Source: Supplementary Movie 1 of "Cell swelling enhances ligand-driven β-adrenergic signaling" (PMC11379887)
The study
The authors use mild osmotic swelling to disturb the membrane and cortex of living cells, and test what this does to signalling by β-adrenergic receptors, using fluorescent sensors in cell lines and in primary heart cells.

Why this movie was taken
It belongs to the cAMP measurements in primary cells. Ventricular cardiomyocytes were isolated from adult CAG-Epac1-camps transgenic mice, which express Epac1-camps, a CFP/YFP FRET sensor for cAMP (cAMP binding lowers FRET), and were imaged by epifluorescence with contraction inhibited. The legend lists CFP (channel 1) and YFP (channel 2) emission; the frames supplied are one cyan panel, probably CFP, and whether YFP is shown elsewhere in the file is unsure. Printed labels read "Baseline" (isotonic medium) and "Swelling" (hypotonic medium); in this study these are 300 and 200 mOsm. The legend mentions no agonist. 55 frames; frame interval not stated. Scale bar 20 µm.

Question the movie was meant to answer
What do the sensor fluorescence and the appearance of the cells do, if anything, when the medium is exchanged from isotonic to hypotonic?

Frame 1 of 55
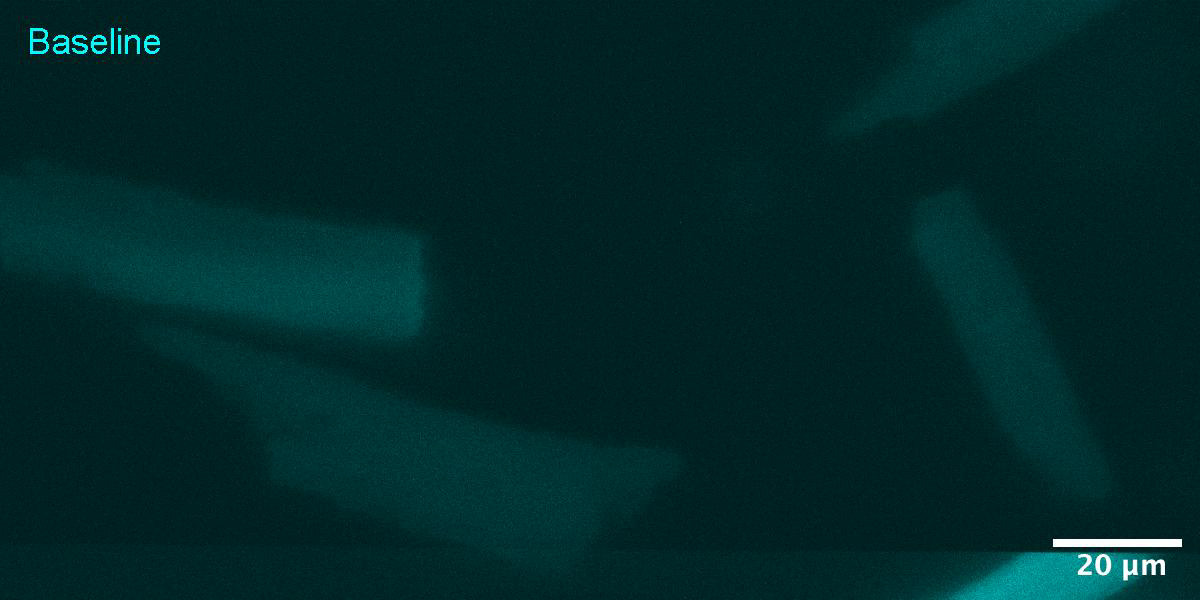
These are ventricular cardiomyocytes from an adult mouse heart, each filled with Epac1-camps. In such cells, β-adrenergic receptors, through Gs, drive adenylyl cyclase to make cAMP, phosphodiesterases break it down, and PKA uses it to strengthen and speed the beat. When cAMP binds the sensor, CFP and YFP move apart, so FRET falls: CFP emission should rise while YFP falls. The swelling step will make water enter by osmosis, loading the membrane and cortex, although myocytes hold spare membrane in T-tubules and caveolae. With no agonist listed, the test is whether swelling alone changes resting cAMP or cell shape. Swelling could also dilute the sensor and dim both fluorophores, so CFP alone cannot settle the cAMP question.

At baseline, in isotonic medium, the cells look relaxed and intact: several are elongated rods, and one has the blunt, squared end expected where an intercalated disc once joined it to a neighbour. Another is broader and irregular, perhaps from the isolation. The sensor spreads diffusely through each cell, as expected for a cytosolic protein, and differences between cells probably reflect expression and thickness rather than cAMP. The much brighter profile at the lower edge is probably not another cell: it runs at the same slant and has the same width as the upper cell, so it is most likely that cell's YFP image overlapping from a split-view detector, a set-up used with these sensor mice in other work (PMC5145230).

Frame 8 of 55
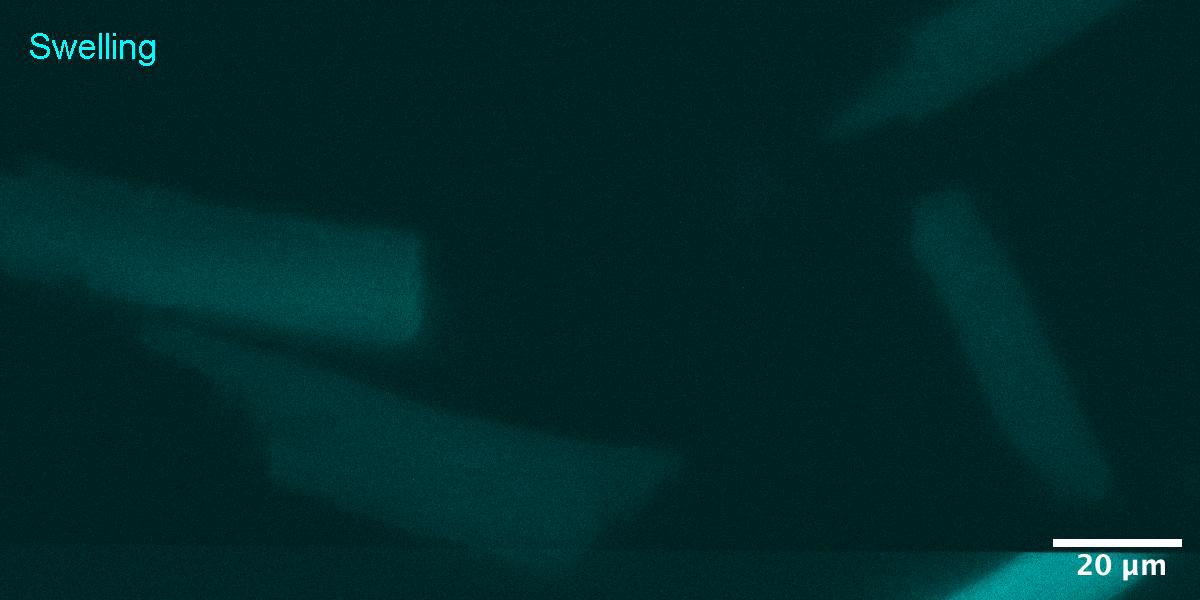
The myocytes rest through baseline with one exception: the blunt-ended cell gives brief, weak tugs. Its squared end pulls in by about 0.5 µm in frame 6, recovers by the next frame, and pulls in again by about 0.4 µm in frame 8, when its flank facing the irregular cell bulges out. The other cells do not move in frame 6, so this is not drift. It is probably a small twitch that the contraction block did not fully suppress, although the second tug could also be a push from the medium exchange.

New medium does seem to reach the field on time: a dim, out-of-focus body beside the upper cell, probably floating debris or a loose cell, disappears between frame 7 and frame 8, the first labelled "Swelling". The drop from 300 to 200 mOsm should now draw water in through the sarcolemma. In other work, ventricular myocytes swell over minutes and widen rather than lengthen (PMC6240595, PMC2788708). The narrow rod holds at about 12.0 µm wide through baseline, so its long sides are a good place to watch. CFP does not rise in any cell, and the slight dimming begins before the switch, so it is more likely bleaching than dilution.

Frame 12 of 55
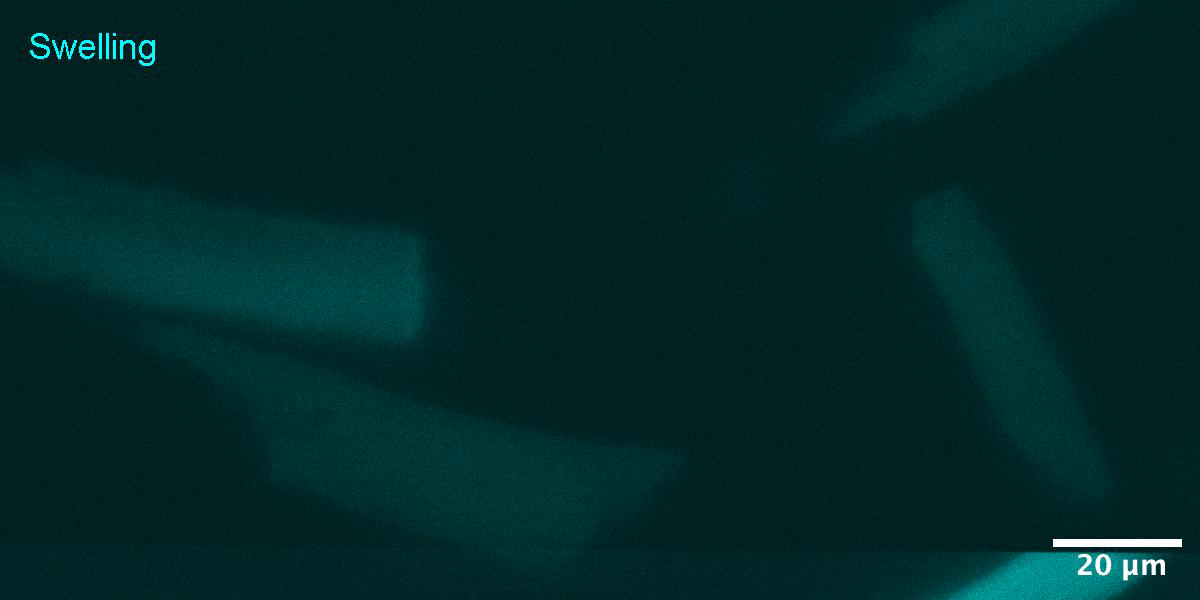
The myocytes are only at the start of their response to hypotonic medium. The blunt-ended cell relaxes after its tug: its end and flank move back within these frames, though the flank stays slightly outside its baseline position. The narrow rod measures about 12.2 µm across, against 12.0 µm at baseline, a hint of widening that a few frames cannot yet separate from the disturbance of the exchange. In other work, myocytes need minutes to reach half of their final swelling (PMC2788708), so a slow onset is expected; without a frame interval I cannot put a time on it here.

CFP does not rise in any cell, so there is no sign of a large, swelling-driven increase in cAMP. It has slipped about 2% below its baseline average in the rods, close to the decline already under way before the switch, so bleaching still explains it. Basal cyclase and phosphodiesterase activity are probably near balance, but a small or local change would escape CFP alone. The cells keep their length and diffuse sensor, with no visible blebbing or loss of contents, so the sarcolemma is tolerating whatever load has arrived.

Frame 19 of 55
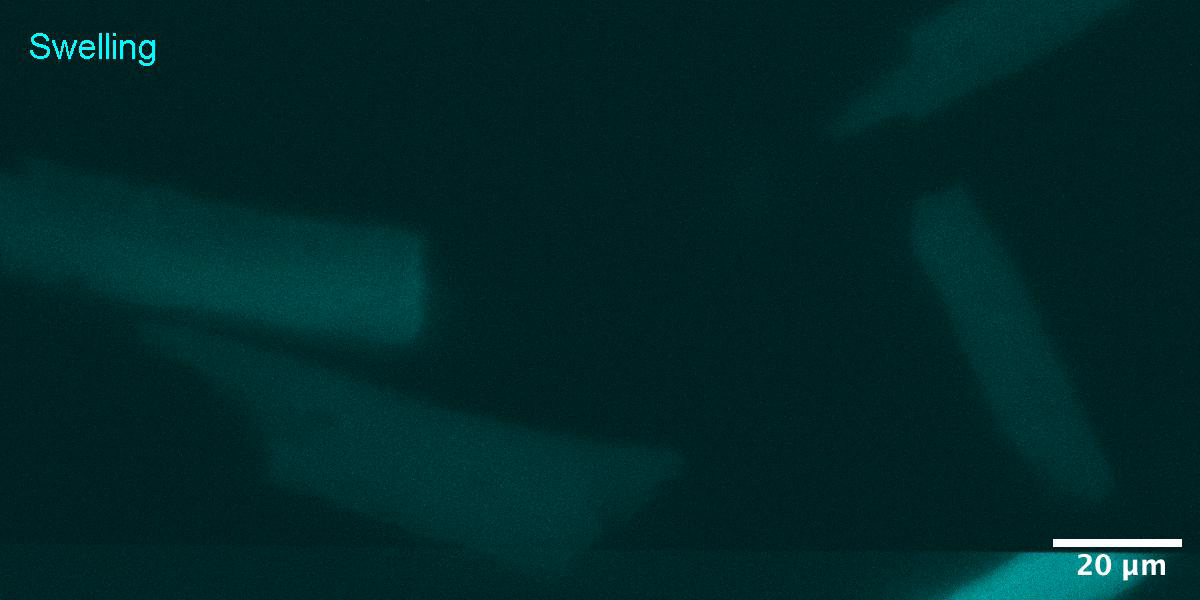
The myocytes are now beginning to swell sideways. The narrow rod widens from about 12.2 to 12.5 µm, moving steadily rather than flickering, while its length stays the same to within about 1%, and the upper cell broadens too. Water is probably entering faster than solute leaves, with the sarcomere lattice holding cell length so that the volume goes into the cross-section. In other work, mouse myocytes in a similarly dilute medium behave as near-perfect osmometers, widening without lengthening, with depth keeping pace with width (PMC6240595).

A 30% gain in volume shared evenly between width and depth would widen this rod by about 1.7 µm, so the swelling is still partial. CFP does not rise in any cell; at the centre of the rod it is about 5% below baseline. Epifluorescence collects light through most of the cell's depth, so thickening alone would barely dim the sensor, whereas widening spreads the same sensor over more area. Widening and bleaching can therefore both contribute, and nothing here suggests a large rise in cAMP. The cells remain unblebbed and retain their sensor, so the sarcolemma still looks intact.

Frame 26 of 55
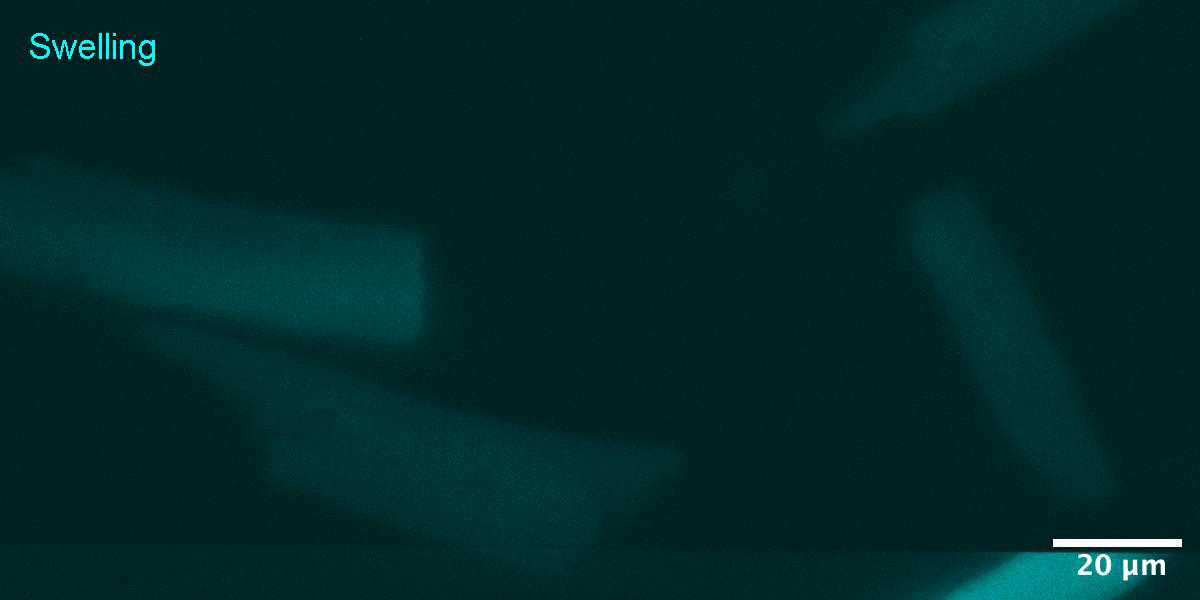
The myocytes keep swelling sideways. The narrow rod widens from about 12.5 to 12.75 µm, roughly 6% above baseline, the blunt-ended and irregular cells are now visibly wider too, and the gap between the right-hand stretch of the blunt-ended cell and its neighbour starts to close. The rod keeps its length and the blunt-ended cell keeps its squared end. Myofibrils probably resist lengthening, while caveolae and sarcolemmal folds can supply the extra membrane: in other work, comparable swelling halves the number of caveolae in rat ventricular myocytes (PMC2788708). Neither is resolved here.

CFP does not climb in any cell, as a large, sustained rise in cAMP should make it do. It continues to fall gently as the cells widen. Without an agonist, adenylyl cyclase activity is probably low and matched by phosphodiesterases. Swelling could still alter how strongly the receptors respond when stimulated, which this recording does not test.

The small, dim patch in the irregular cell stands out a little more than at baseline, and a similar patch is now emerging in the upper cell. Both could be organelles or spaces that exclude the sensor, coming into view as the cells swell or as focus shifts slightly.

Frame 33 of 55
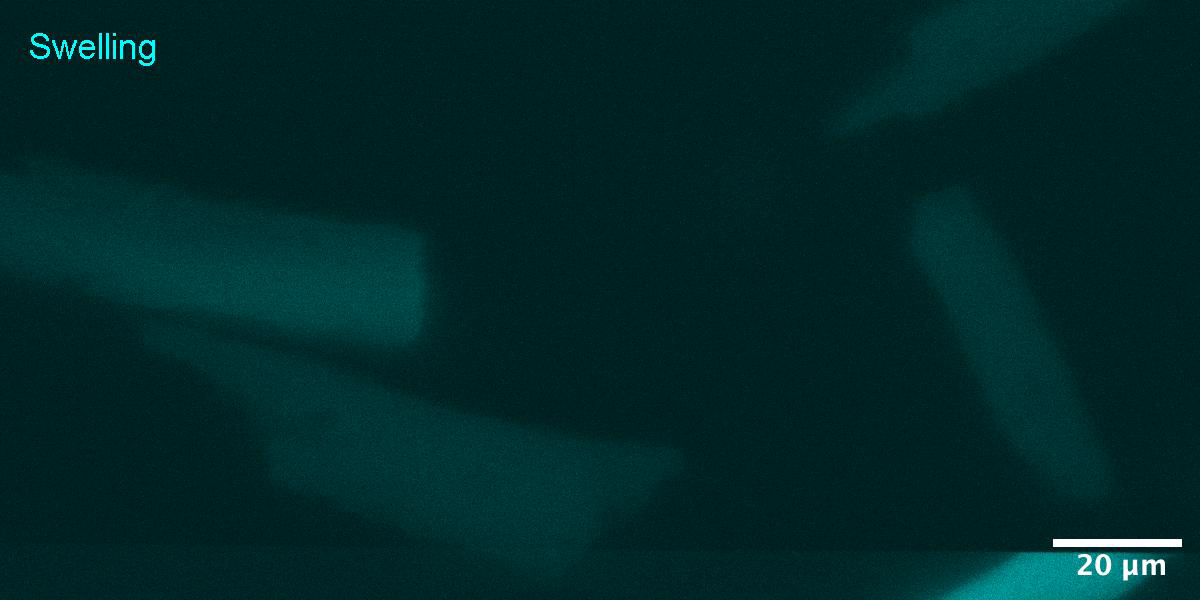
The myocytes go on widening through this later stretch of hypotonic exposure. The narrow rod reaches about 12.9 µm, 7% above baseline, and the upper cell is close to 10% broader. The narrow gap between the blunt-ended and irregular cells is a sensitive place to look, because both cells grow into it: along the right-hand stretch it has narrowed from about 2.9 µm at baseline to about 1.9 µm as the facing flanks approach each other. Swelling is therefore shared by all the measurable cells, as expected of an osmotic response, rather than being a peculiarity of one.

The dimming is a few percent and falls as the width grows, so much of it fits sensor spread over a broader footprint, with bleaching as the other likely part. CFP does not rise in any cell, so a delayed, large increase in cAMP remains unlikely. In other work, swollen heart cells can open volume-sensitive chloride channels and lose solute, which limits swelling (PMC2788708), but no shrinkage appears here that would point to such recovery. The sarcolemma still shows no blebs, and the sensor remains inside the cells.

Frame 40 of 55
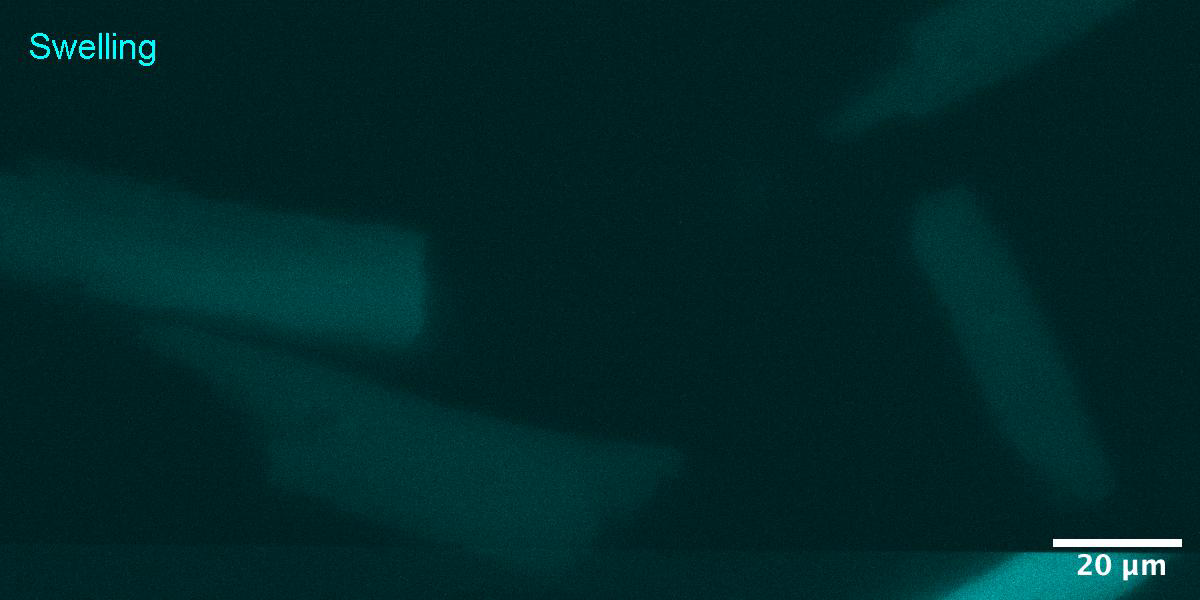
The myocytes continue to swell, but the pace is slowing. The narrow rod moves only from about 12.9 to 13.0 µm, and the gap beside the blunt-ended cell narrows a little further, to roughly 1.7 µm. The slowing suggests that water entry is approaching a limit, probably as osmotic equilibrium nears and perhaps as solute leaves the cells. The squared end stays square, the rod keeps its length, and no cell blebs or loses its sensor, so the sarcolemma still appears intact while its contour is being stretched.

CFP keeps drifting down slightly and rises in no cell. This makes a strong rise in cAMP less likely but does not rule one out: in other work an Epac-based CFP/YFP sensor changes its emission ratio by only about 30% (PMC2271053), with CFP contributing part of that. The sensor is also cytosolic, so it averages the cell and could miss cAMP confined near T-tubules or caveolae by phosphodiesterases. The simplest reading is that receptors and cyclase are largely idle without agonist, and that this amount of swelling does not strongly engage them. The dim patch in the upper cell has become distinct.

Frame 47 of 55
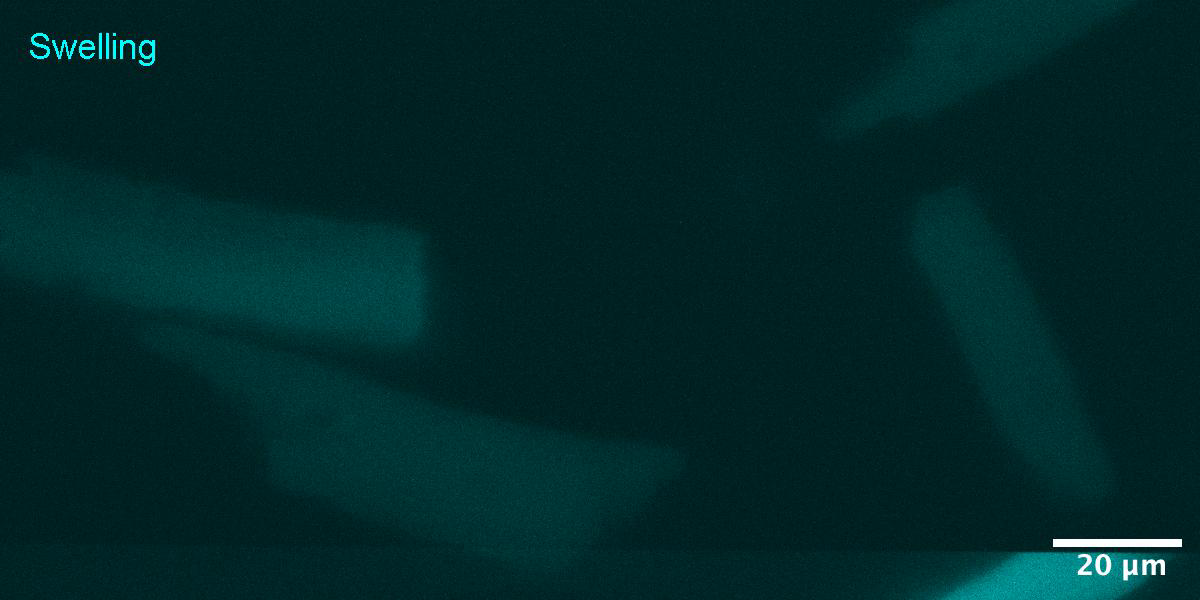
The myocytes still widen slowly, with no sign of reversal. The narrow rod is now about 13.1 µm across, close to 9% above baseline, the upper cell is about 12% broader than at the start, and the blunt-ended and irregular cells have gained about 5 to 6%. The rod's length remains within about 1% of baseline, so the growth is almost purely sideways, as expected when the sarcomere lattice fixes the long axis. The squared end stays in place, and the gap beside the irregular cell has shrunk to about half its original width.

No regulatory shrinkage appears, so either volume-sensitive channels are not carrying out enough solute to reverse the swelling, or they are only slowing it. CFP drifts down by about another percent or less in each cell, giving no hint of a slow build-up of cAMP, though a small or local rise would be missed. With contraction inhibited, the lack of sustained shortening says little about calcium entry, so the evidence for an intact sarcolemma is the retained sensor and the absence of blebs. Probably basal cAMP synthesis and breakdown remain near balance.

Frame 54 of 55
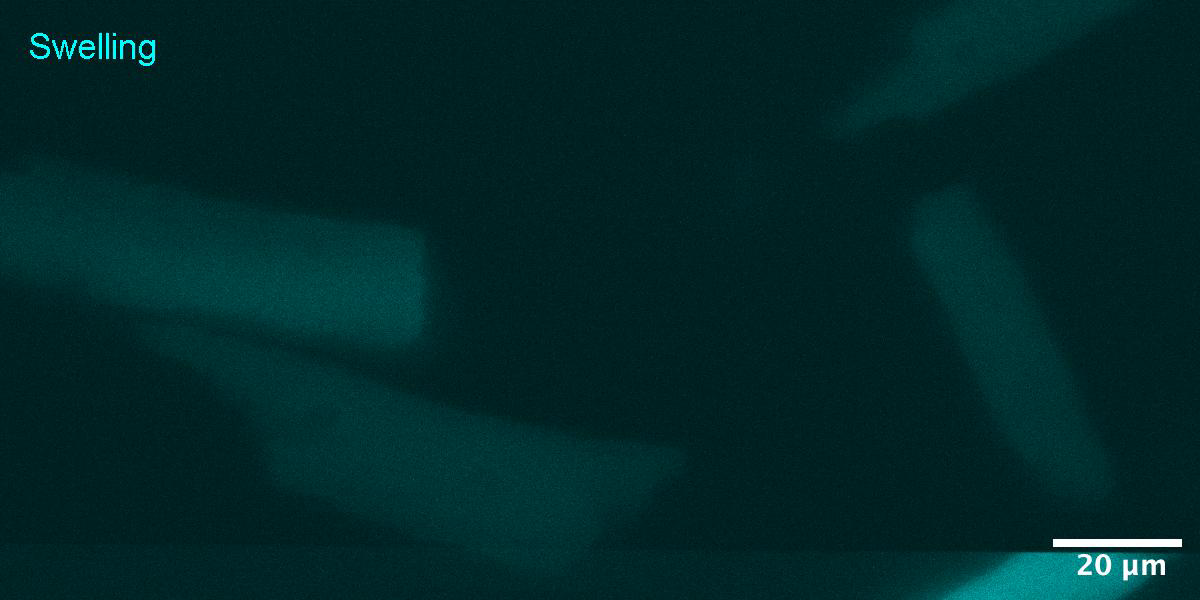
The myocytes end the recording visibly wider than they entered hypotonic medium, and the last widening is slight. The narrow rod reaches about 13.2 µm, 9 to 10% above baseline, while the upper cell has levelled off at about 13% broader. If depth grew in proportion, as reported in other work (PMC6240595), the rod's volume would be up by about 20%; if only width grew, by about 10%. The squared end stays in place, no cell blebs, and no shrinkage begins.

At the centre of the rod, CFP is about 9% below baseline, yet the signal summed across its width has fallen only 2 to 3%, so most of the dimming is sensor spread over a wider cell, with little lost. CFP rises in no cell. The upper cell's probable YFP image has dimmed by about 4% and its CFP by more, 7 to 9%, so their ratio moves, if anything, away from a rise in cAMP; faster bleaching of CFP probably explains the difference. The simplest guess is that basal cyclase and phosphodiesterase activity still offset each other, though a steady level would also result if both shifted together. The dim patches in the irregular and upper cells remain clearer than at baseline. Whether receptors respond differently in swollen cells would need an agonist.

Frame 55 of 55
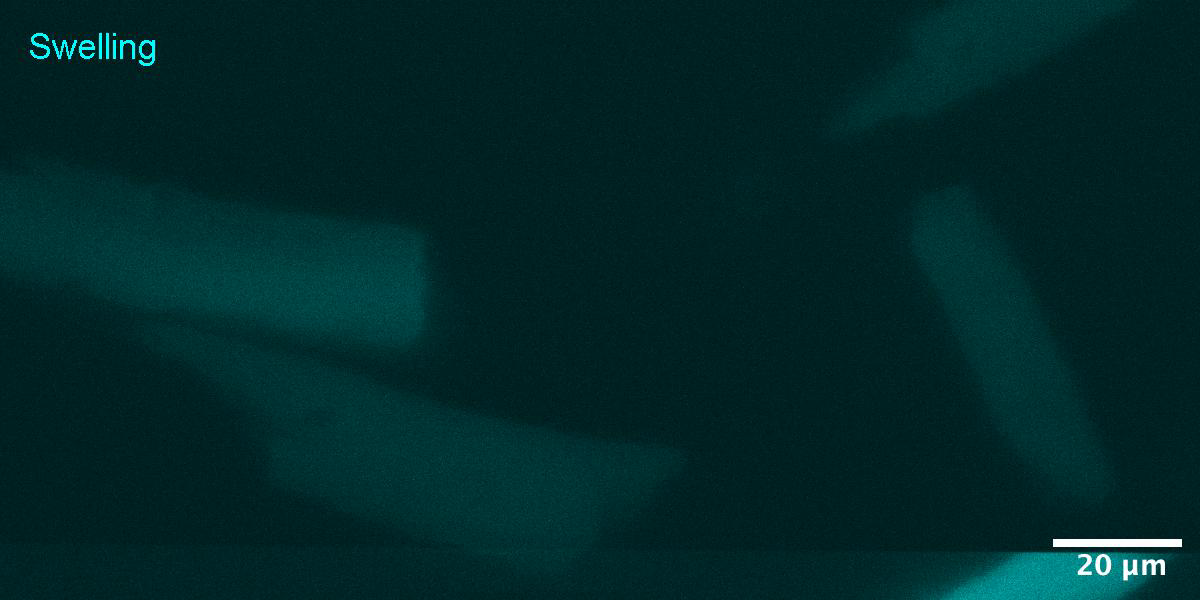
The myocytes finish the recording in the same swollen, unblebbed state, with no change between these last two frames that stands out from noise. CFP holds level in each cell and the outlines stay where they were, wider than at baseline and with the gap beside the irregular cell about half closed. Hypotonic medium alone has therefore widened the cells without a visible surge in cAMP or a loss of sensor, within the limits of reading mostly CFP.

The dim patch in the irregular cell is distinct in this last frame. It was already present at baseline, so it is not a new vacuole, but it has gained contrast while the cells swelled. At about 5 µm long it is small for an adult ventricular myocyte's nucleus, so its identity is better left open.

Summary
In ventricular myocytes, β-adrenergic receptors act through Gs and adenylyl cyclase to make cAMP, and phosphodiesterases remove it. When cAMP binds Epac1-camps, FRET falls, so CFP should brighten while YFP dims. At baseline the cells are intact, relaxed rods plus one irregular cell, all with diffuse sensor; the blunt-ended cell gives a brief 0.5 µm tug in frame 6 and another in frame 8. The label changes to hypotonic at frame 8, when an out-of-focus floating body also vanishes, so fluid probably moved then.

From about frame 12 the cells swell sideways. The narrow rod widens from 12.0 to about 13.2 µm by frame 55, the upper cell by about 13%, and the blunt-ended and irregular cells by about 5 to 6%, while the gap between those two narrows from about 2.9 to 1.4 µm along its right-hand stretch. The rod's length stays within about 1%. Widening is fastest up to about frame 33 and then slows, without reversing. No cell blebs or visibly loses its contents. Frame times are unknown.

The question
When the medium becomes hypotonic, the cells widen gradually and keep their length and sensor, and CFP does not rise. It falls at the cell centre by about 9% in the narrow rod, 7% in the blunt-ended cell and 3% in the irregular cell. The rod's summed signal falls only 2 to 3%, so most of its dimming is sensor spread over a wider cell; bleaching, which began before the switch, probably adds the rest. The bright profile at the lower edge is probably the upper cell's YFP image. It dims by about 4%, less than that cell's CFP, so the ratio shows no move toward higher cAMP. A small or local change in cAMP cannot be excluded, because YFP is visible for part of one cell at most. With no agonist listed, the movie does not test whether swelling changes receptor responses.

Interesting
First, the cells widen without lengthening. Sarcomeres and titin probably direct swelling sideways; in other work, mouse myocytes widen rather than lengthen, with depth keeping pace (PMC6240595). I am confident of the widening, since the rod's edges stay equally sharp and the field does not drift, but depth is unseen. Confocal stacks with a membrane dye would measure volume, and an isotonic exchange would be the control.

Second, the dim patch in the irregular cell gains contrast, from about 17% to 23% below its surroundings, and a patch barely detectable at baseline in the upper cell reaches about 11 to 13%. They could be organelles that exclude the sensor, folds, or dilated T-tubules or vacuoles. Confidence in the trend is fair and in its cause low; a small focus change is an alternative. An extracellular dye would show whether they open to the medium, and a nuclear dye would test for nuclei.

Third, only the blunt-ended cell tugs, in a frame before the switch and again as the medium changes. Spontaneous calcium release could produce a weak local contraction despite the block. Confidence is low. A calcium dye in faster recordings would test this and show whether swelling changes its frequency.

